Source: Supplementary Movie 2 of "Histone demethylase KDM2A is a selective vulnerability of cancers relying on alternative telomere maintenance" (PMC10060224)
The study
Some cancer cells keep their telomeres by a recombination-based route called alternative lengthening of telomeres (ALT). The authors use CRISPR/Cas9 to remove chromatin regulators, including the histone H3K36 demethylase KDM2A, from human cells that use ALT and from cells that use telomerase, and test the effects.

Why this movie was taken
To follow single cells through division. The cells are ALT#1, an ALT-immortalized line from ATRX-depleted, large T-transformed human IMR90 lung fibroblasts, here transduced with sgK#1, a guide RNA targeting KDM2A. A separate movie shows control-guide cells. Cells were held in G2 with thymidine and then a CDK1 inhibitor (Ro-3306), and released by washing before imaging. Green is GFP-H2B, marking chromatin; it is overlaid on a grey transmitted-light view of the cells (type not stated). One panel; the yellow dashed square marks a mitotic event. The methods give one image per 5 min for 8 h; the printed clock runs from 0 to about 7 h 46 min, relative to the first image. Scale bar 100 µm.

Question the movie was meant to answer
After release from the G2 block, how do KDM2A-depleted ALT#1 cells go through mitosis, and what becomes of them?

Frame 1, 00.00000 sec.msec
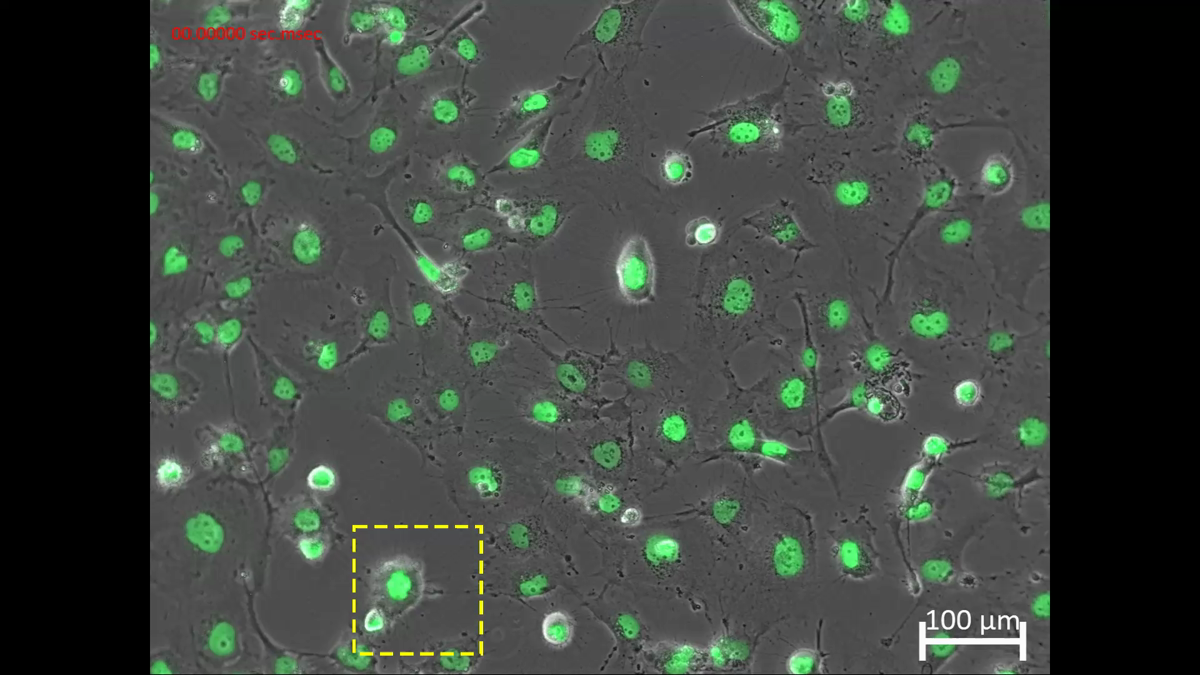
These are ALT fibroblasts, which rebuild their telomeres by copying from other telomeric DNA through homologous recombination, without relying on telomerase. Telomeres that have been clustered or joined during this repair must come apart before the chromosomes can segregate. The guide RNA targets KDM2A, which removes methyl groups from H3K36, and the movie asks whether cells lacking it can complete division. Ro-3306 blocks CDK1, the kinase that drives mitotic entry; washing it out should let cyclin B–CDK1 trigger chromosome condensation, rounding, spindle assembly and, after the checkpoint is satisfied, anaphase and cytokinesis. GFP-H2B reports chromatin shape but cannot show telomeres or the spindle.

At the first image most cells are still in interphase: they are flat and spread, and their nuclei have smooth outlines with dark, H2B-poor spots that are probably nucleoli. Intact nuclei alone cannot distinguish G2 cells from cells that escaped synchrony. Nuclear size varies and a few nuclei are bilobed, so some irregularity already exists. The boxed cell has partly retracted around bright, compact chromatin, consistent with mitotic entry, though no chromosomes are resolved. Scattered round, refractile cells also hold dense chromatin; some may be mitotic, but those with surface blebs may be dying. Their fates need later frames.

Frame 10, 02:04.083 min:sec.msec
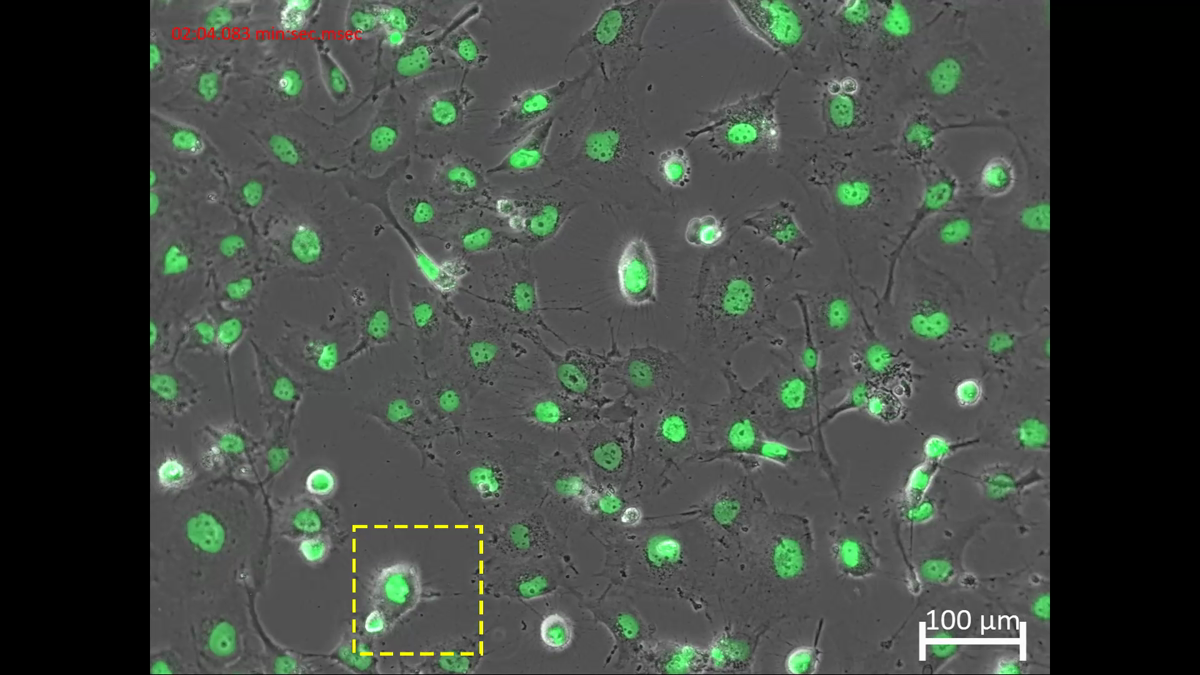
Two minutes after the first image, the boxed cell is still holding its chromatin in one piece, so it has not reached anaphase. The H2B mass is bright, lacks visible nucleolar spots and has shifted slightly in outline, which is now more notched on one side. This fits condensed chromosomes being moved about before they align, as in prometaphase, but neither a metaphase plate nor individual chromosomes can be made out, so the stage is a guess. In other human cells, chromosome capture and checkpoint silencing usually take tens of minutes, so the lack of segregation here is no sign of delay.

The clearest change is in a small round cell in the upper middle of the field: its surface blebs have rearranged around dense chromatin within these two minutes. That fast, actomyosin-driven blebbing favours dying over dividing, though it is not proof. The spread cells keep intact nuclei with nucleolar spots, so no new wave of mitotic entry is visible yet.

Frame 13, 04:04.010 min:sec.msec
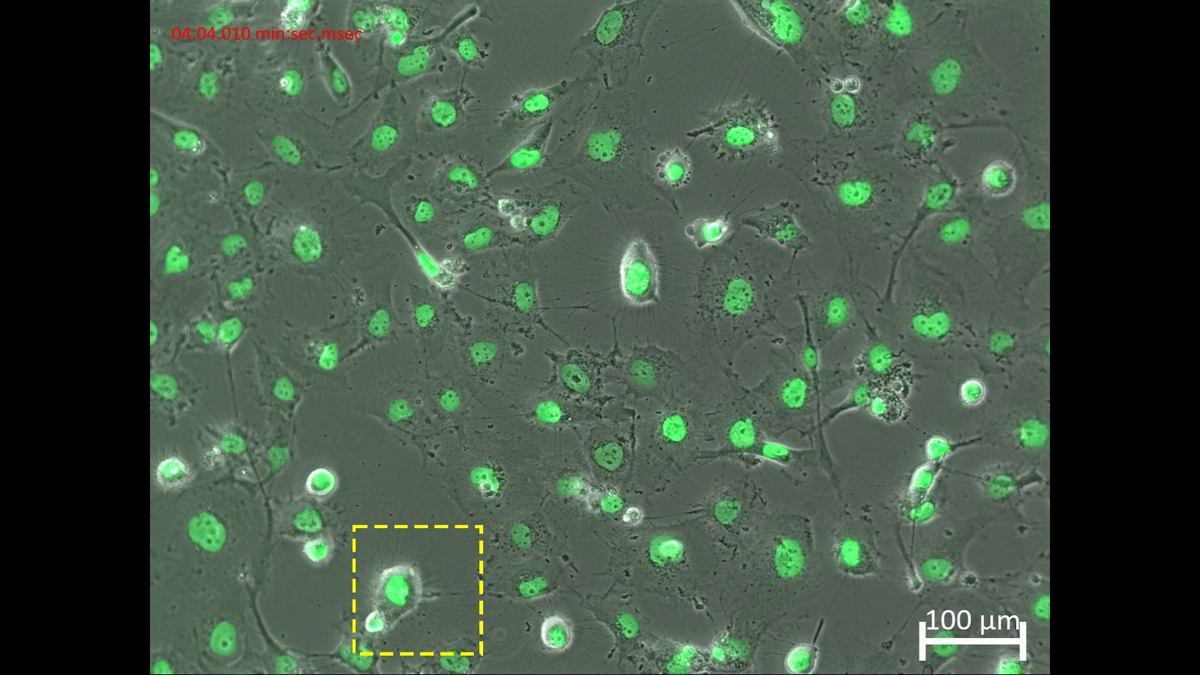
The boxed cell is still before anaphase at 4 min: its H2B-labelled chromatin stays in one notched, compact mass, with no plate and no separating sets, and the cell body keeps its partly retracted shape. If it is in prometaphase, four minutes is well within the time human cells normally need to attach and align chromosomes, so this says nothing yet about losing KDM2A.

The fast activity is again at the cell surface. The small blebbing cell in the upper middle has pulled in much of its bleb on one side, keeping a single large lobe there, while its opposite side is drawn out to a point; its round neighbour carries a more obvious ring of blebs. Blebs form where the membrane detaches from the actin cortex and are pulled back as cortex rebuilds, probably the cycle at work here. It needs a living, contractile cell, so death is not settled; disturbed mitosis or mitotic exit can also cause blebbing.

The spread cells keep smooth interphase nuclei with nucleolar spots, so no further mitotic entry is evident.

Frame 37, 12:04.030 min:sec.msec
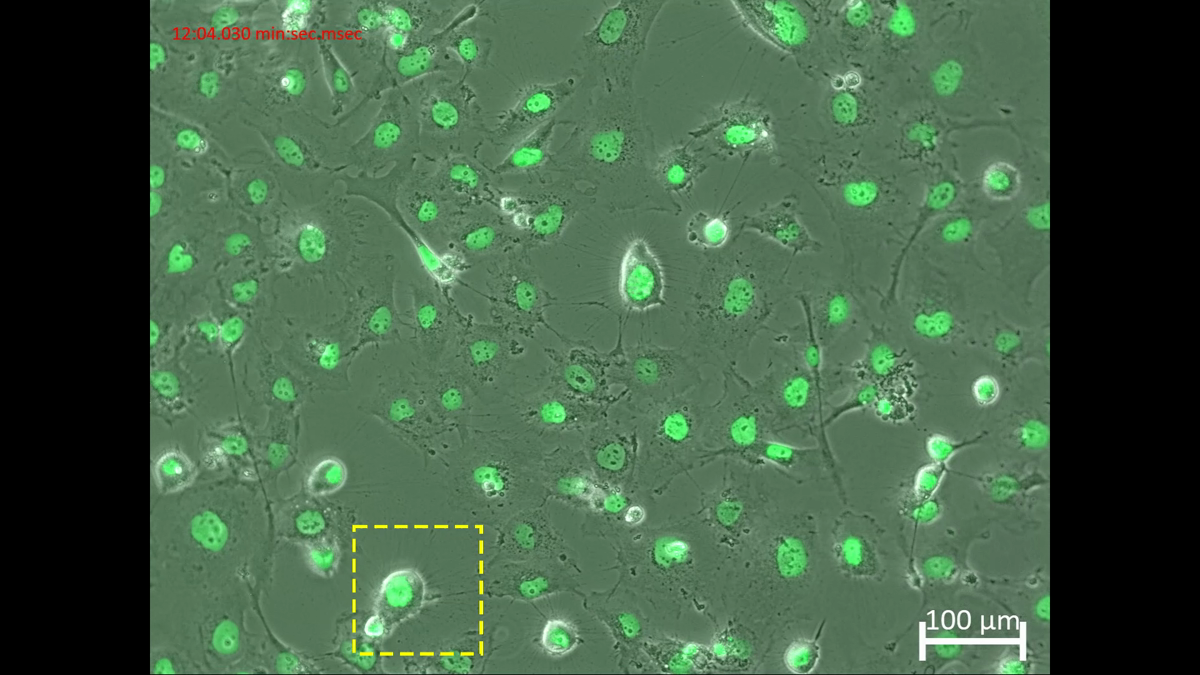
Several rounded cells are regaining adhesion and spreading over these eight minutes, and none visibly splits its chromatin first. The blebbing neighbour in the upper middle loses its ring of blebs and bright edge and flattens around a single compact nucleus. Near the boxed cell, one round cell elongates with its chromatin shifted to one end, and another loses its rounded edge. Their cortical tension is probably falling as integrin adhesions re-form. This could be recovery from handling during the wash, post-mitotic spreading of cells that divided before imaging, or exit without division.

This weakens my earlier reading that rapid blebbing favours death, at least for that neighbour. The adjacent cell instead rounds up again around dense, smooth chromatin with large blebs, so its fate stays open.

The boxed cell's body is rounder at its upper end, but its chromatin remains one mass, now smoother in outline with no plate. An intact nucleus in a cell still rounding up, late G2 or prophase, is therefore as plausible as prometaphase.

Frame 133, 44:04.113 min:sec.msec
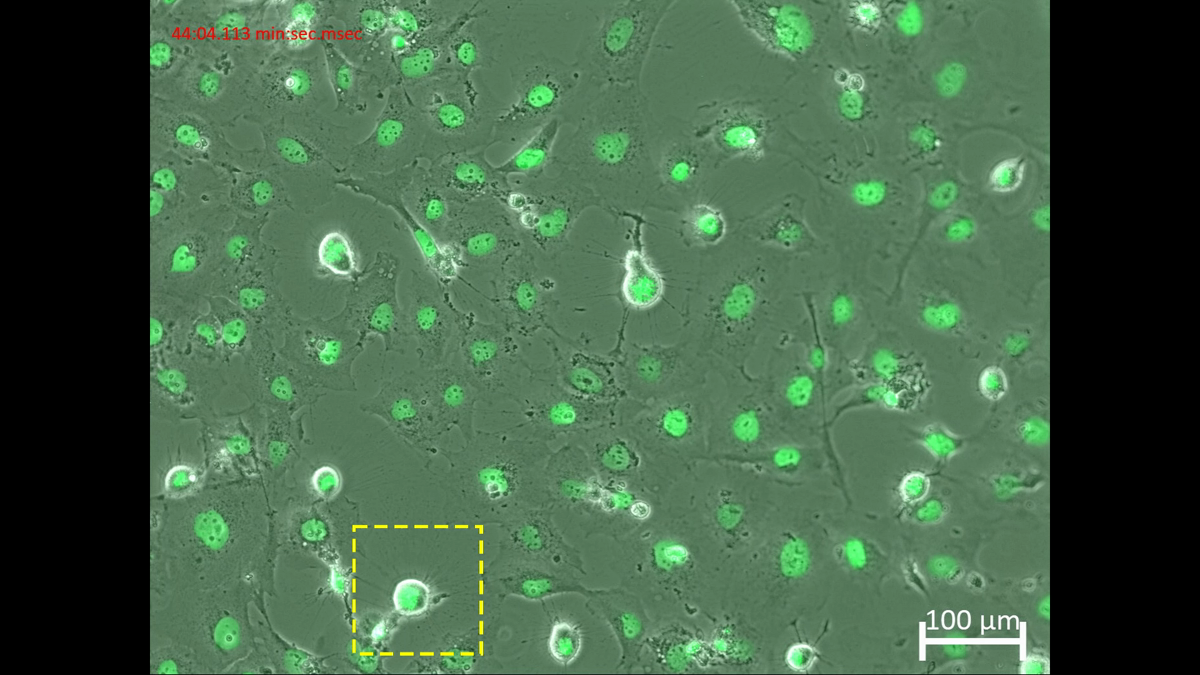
Cells are now entering mitosis in clear view, as expected once washout frees CDK1. Left of centre, a spread cell whose nucleus still showed nucleolar spots at 12 min begins retracting by about 22 min and is compact and bright-edged by 44. The central teardrop cell shows entry best: its smooth nucleus gives way by about 24 min to a ragged mass of H2B-labelled clumps, probably condensed chromosomes in prometaphase, while its body draws in and leaves thin retraction fibres. In other cells, CDK1 drives rounding by activating Ect2–RhoA–myosin to stiffen the cortex while adhesions are dismantled, making room for the spindle.

The boxed cell's chromatin swells to about 900 µm² by 12–18 min and then compacts to about 630 µm² by 32 min, so its envelope probably breaks down in that window. Its body is fully round by about 40 min. This favours late G2 or prophase at 12 min over my first prometaphase reading. I also called the elongated cell near the box re-spreading, but it has rounded again. The blebbing upper-middle cell, by contrast, is calming and flattening.

None of these rounded cells visibly separates its chromatin yet; most nuclei remain in interphase, so entry is staggered.

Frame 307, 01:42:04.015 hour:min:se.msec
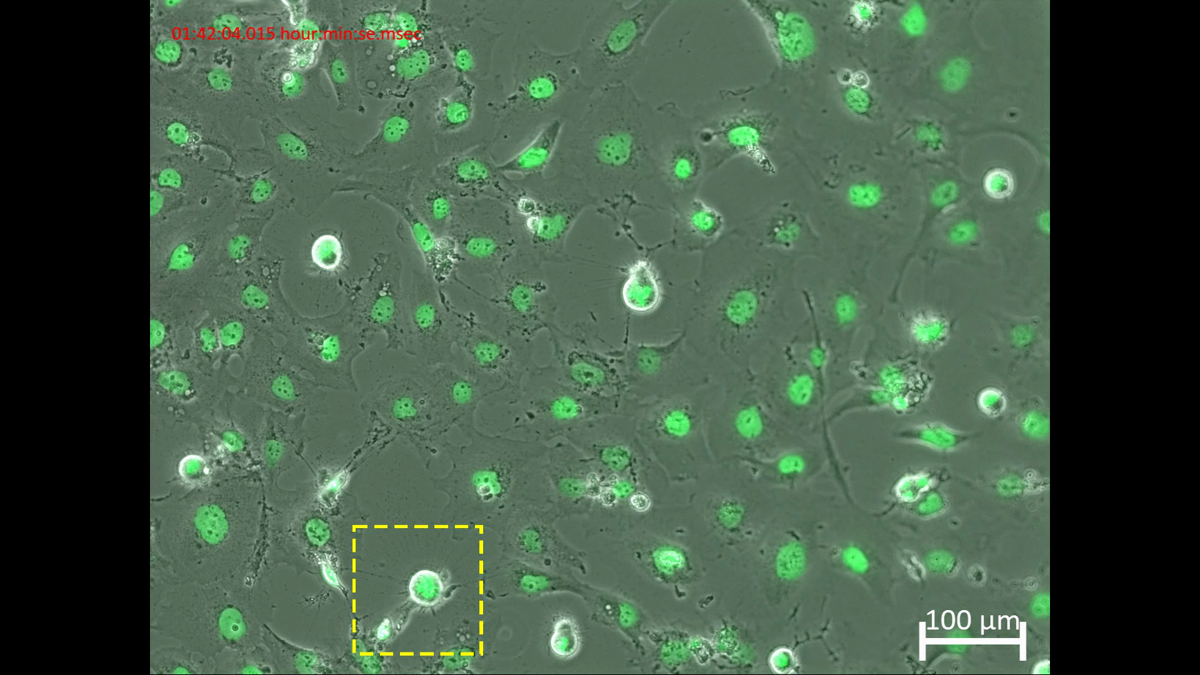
The first clear separation of chromosomes comes at the lower right, and it is three-way. That round cell holds its H2B-labelled chromatin as a Y-shaped plate from about 1 h 10 to 1 h 28; at 1 h 30–1 h 34 the arms pull apart, and by 1 h 42 three chromatin groups lie in a lengthening body. A Y-shaped plate opening into three sets is what a tripolar spindle produces, although no pole is labelled. The cause is a guess: tetraploid cells with faulty p53 cluster their extra centrosomes poorly (PMC3208627), and large T disables p53.

Other mitotic-looking cells are held rounded. The boxed cell stays round for nearly an hour with no plate. The central cell withdraws its upper process and its chromatin now has arms, perhaps another multipolar plate, while the cell left of centre keeps one mass. In other human cells, anaphase usually follows nuclear envelope breakdown within about an hour, so delay is plausible. Unattached kinetochores could cause it, and so could leftover CDK1 inhibitor, since low Ro-3306 alone stalls mitosis for about 100 minutes (PMC4589785).

Above the lower-right cell, a spread cell with a bilobed nucleus contracts within minutes, around 1 h 22–1 h 24, into a ragged body without a smooth rounded stage, which favours early apoptosis. The small round cell above and left of the box shrinks, then elongates without visible daughters, so rounding alone does not prove mitosis.

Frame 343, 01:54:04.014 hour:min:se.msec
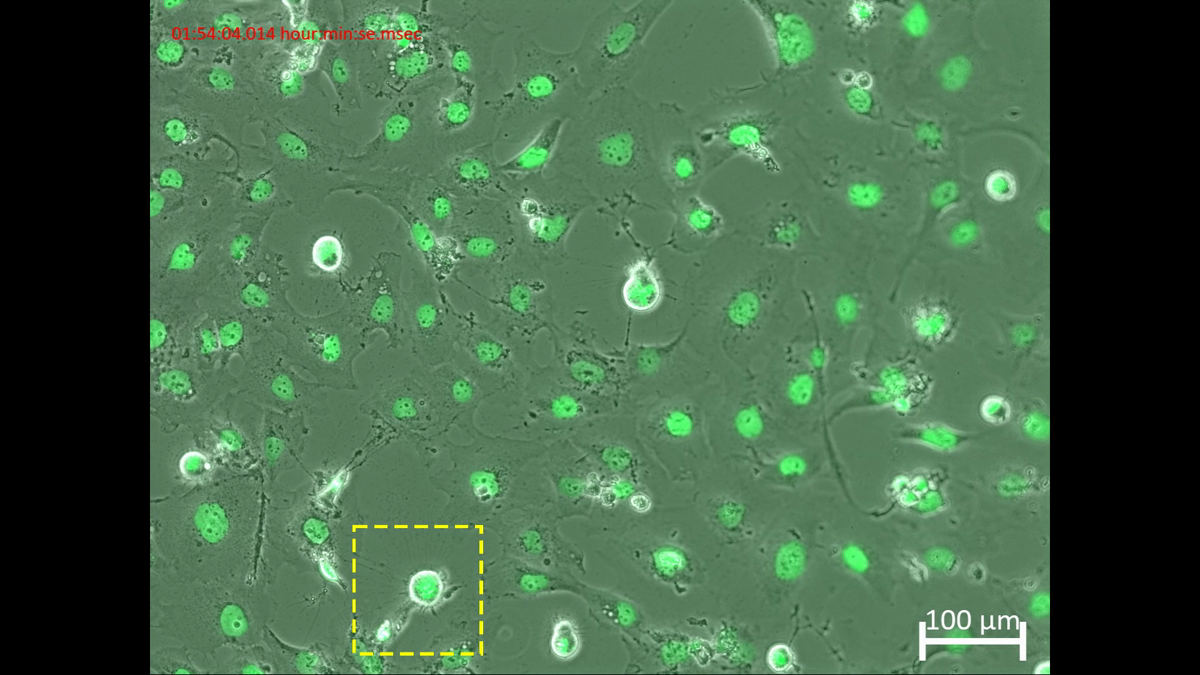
The lower-right cell now divides into three. Between about 1 h 44 and 1 h 50 its body furrows into three main rounded bodies, each holding one H2B-labelled mass, with smaller chromatin-free blebs alongside, and this arrangement persists to 1 h 54. Because the chromatin had already parted into three sets before the body split, this is best read as tripolar anaphase followed by cytokinesis rather than apoptotic break-up, in which nuclear fragments of varied size would be expected. In other cells, tripolar metaphases can yield three daughters, though two of them often fuse again during telophase or cytokinesis (PMC3071733). Each daughter should receive an unbalanced chromosome set.

The ragged cell above keeps blebbing around irregular chromatin without breaking apart, so its fate stays open.

The boxed cell, the cell left of centre and the central teardrop cell remain round with unseparated chromatin. For the boxed cell that is now about 70 minutes, making delay more plausible.

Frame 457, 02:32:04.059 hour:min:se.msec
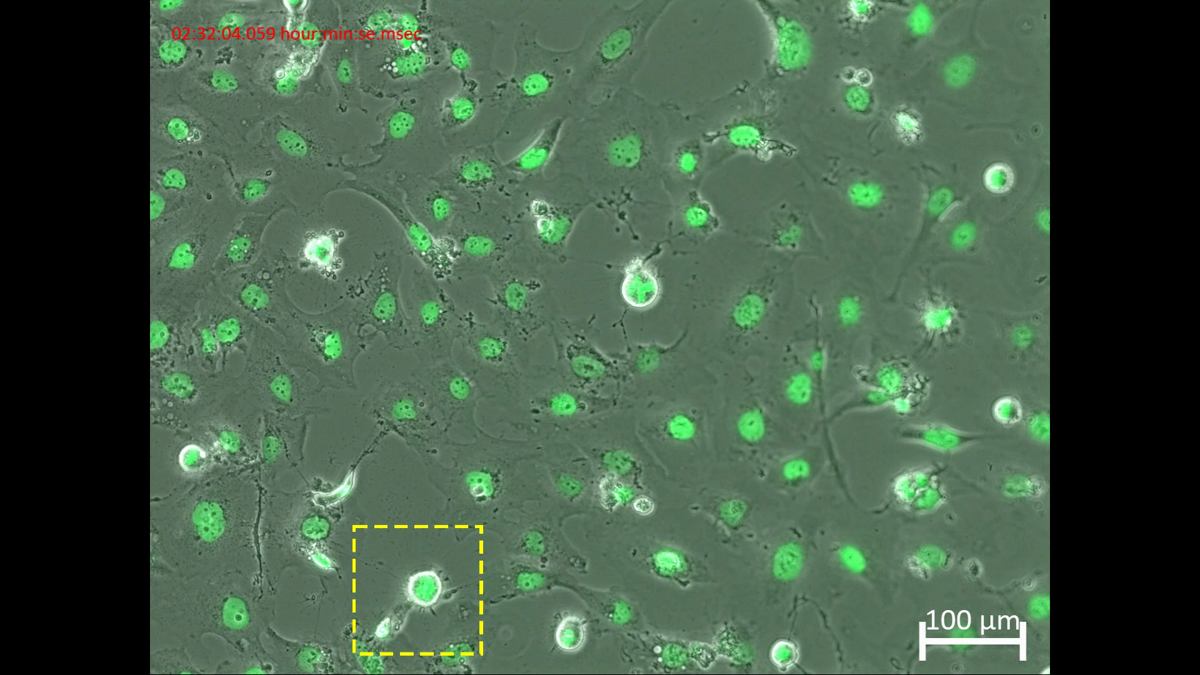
A cell held round for over an hour and a half now fails without dividing. The cell left of centre, compact since about 44 min, keeps a smooth edge until 2 h 18, then blebs from about 2 h 20 and stays ragged, with its H2B-labelled chromatin forking into uneven lumps by 2 h 32 and no two separate sets visible. Death after prolonged mitosis is possible: in other cells, the survival protein Mcl-1 declines during mitotic arrest (PMC4868679). Blebbing mitotic exit, as slippage or a failed anaphase, remains just as possible.

Upper right, a spread cell with a speckled nucleus collapses between about 2 h 02 and 2 h 06 into a small, ragged body and does not recover. No smooth rounded stage came first, so this looks like apoptosis from interphase; not every loss here need be mitotic.

The lower-right cell's three bodies stay pressed together, each with its own chromatin mass, which fits daughters of a three-way division that have not yet spread. The boxed cell, round for about 108 minutes, and the central cell still show no separation; the central cell's chromatin keeps its armed outline, as a multipolar plate would.

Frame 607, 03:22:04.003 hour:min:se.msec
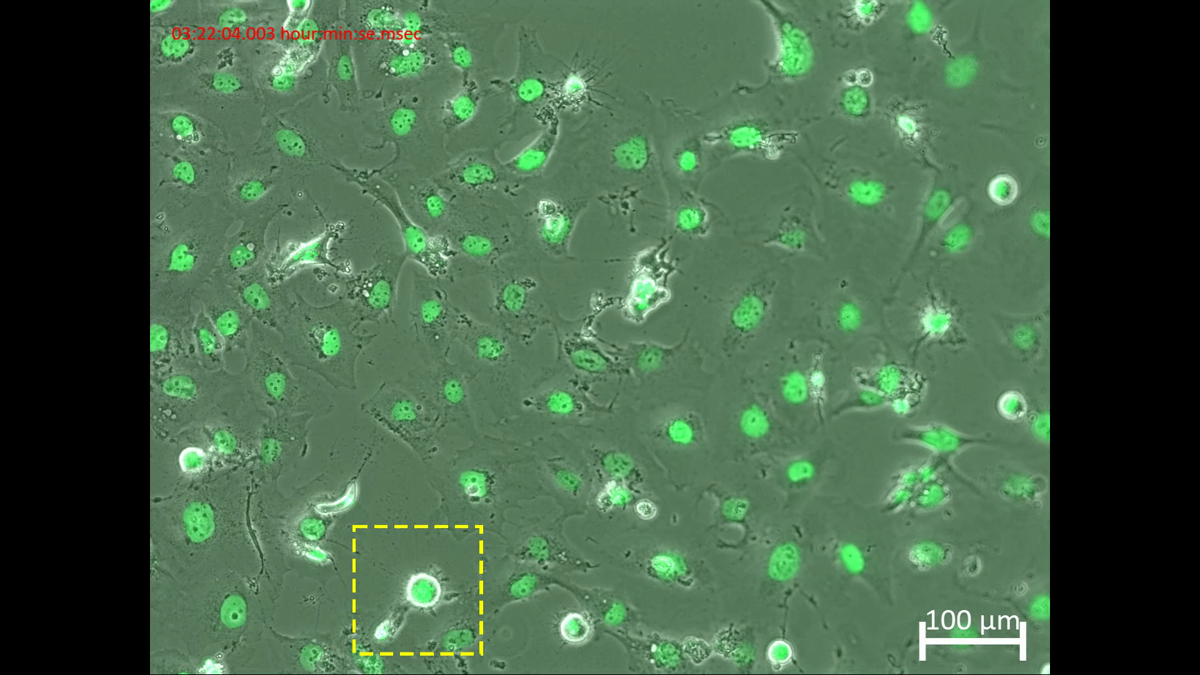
The central cell finally tries to segregate its chromosomes, in several directions, and fails to divide. Its H2B-labelled chromatin forms a cross-shaped plate until 2 h 44, and at 2 h 48–2 h 54 it parts into at least three groups while the body deforms. By 2 h 58 the cell is pinched into two linked lobes, but from 3 h 02 to 3 h 08 the lobes are drawn back into one irregular body with the chromatin gathered together. This suggests a multipolar anaphase followed by furrow regression. It is not simple slippage, in which nuclei re-form without anaphase.

The lower-right cell's three chromatin masses become smooth and rounded by about 3 h and move apart as the cytoplasm flattens. That fits three daughter nuclei re-forming after a tripolar division. The cell left of centre turns from blebbing to a flattened, branched shape around uneven chromatin; slippage or a failed anaphase is now more plausible there than death.

Separately, a spread cell in the upper middle and a slender cell right of centre collapse by about 2 h 40–2 h 48 into small, ragged bodies without a smooth rounded stage, probably interphase apoptosis.

The boxed cell, round for about 158 minutes, still holds one compact chromatin mass, strengthening the case for prolonged mitosis.

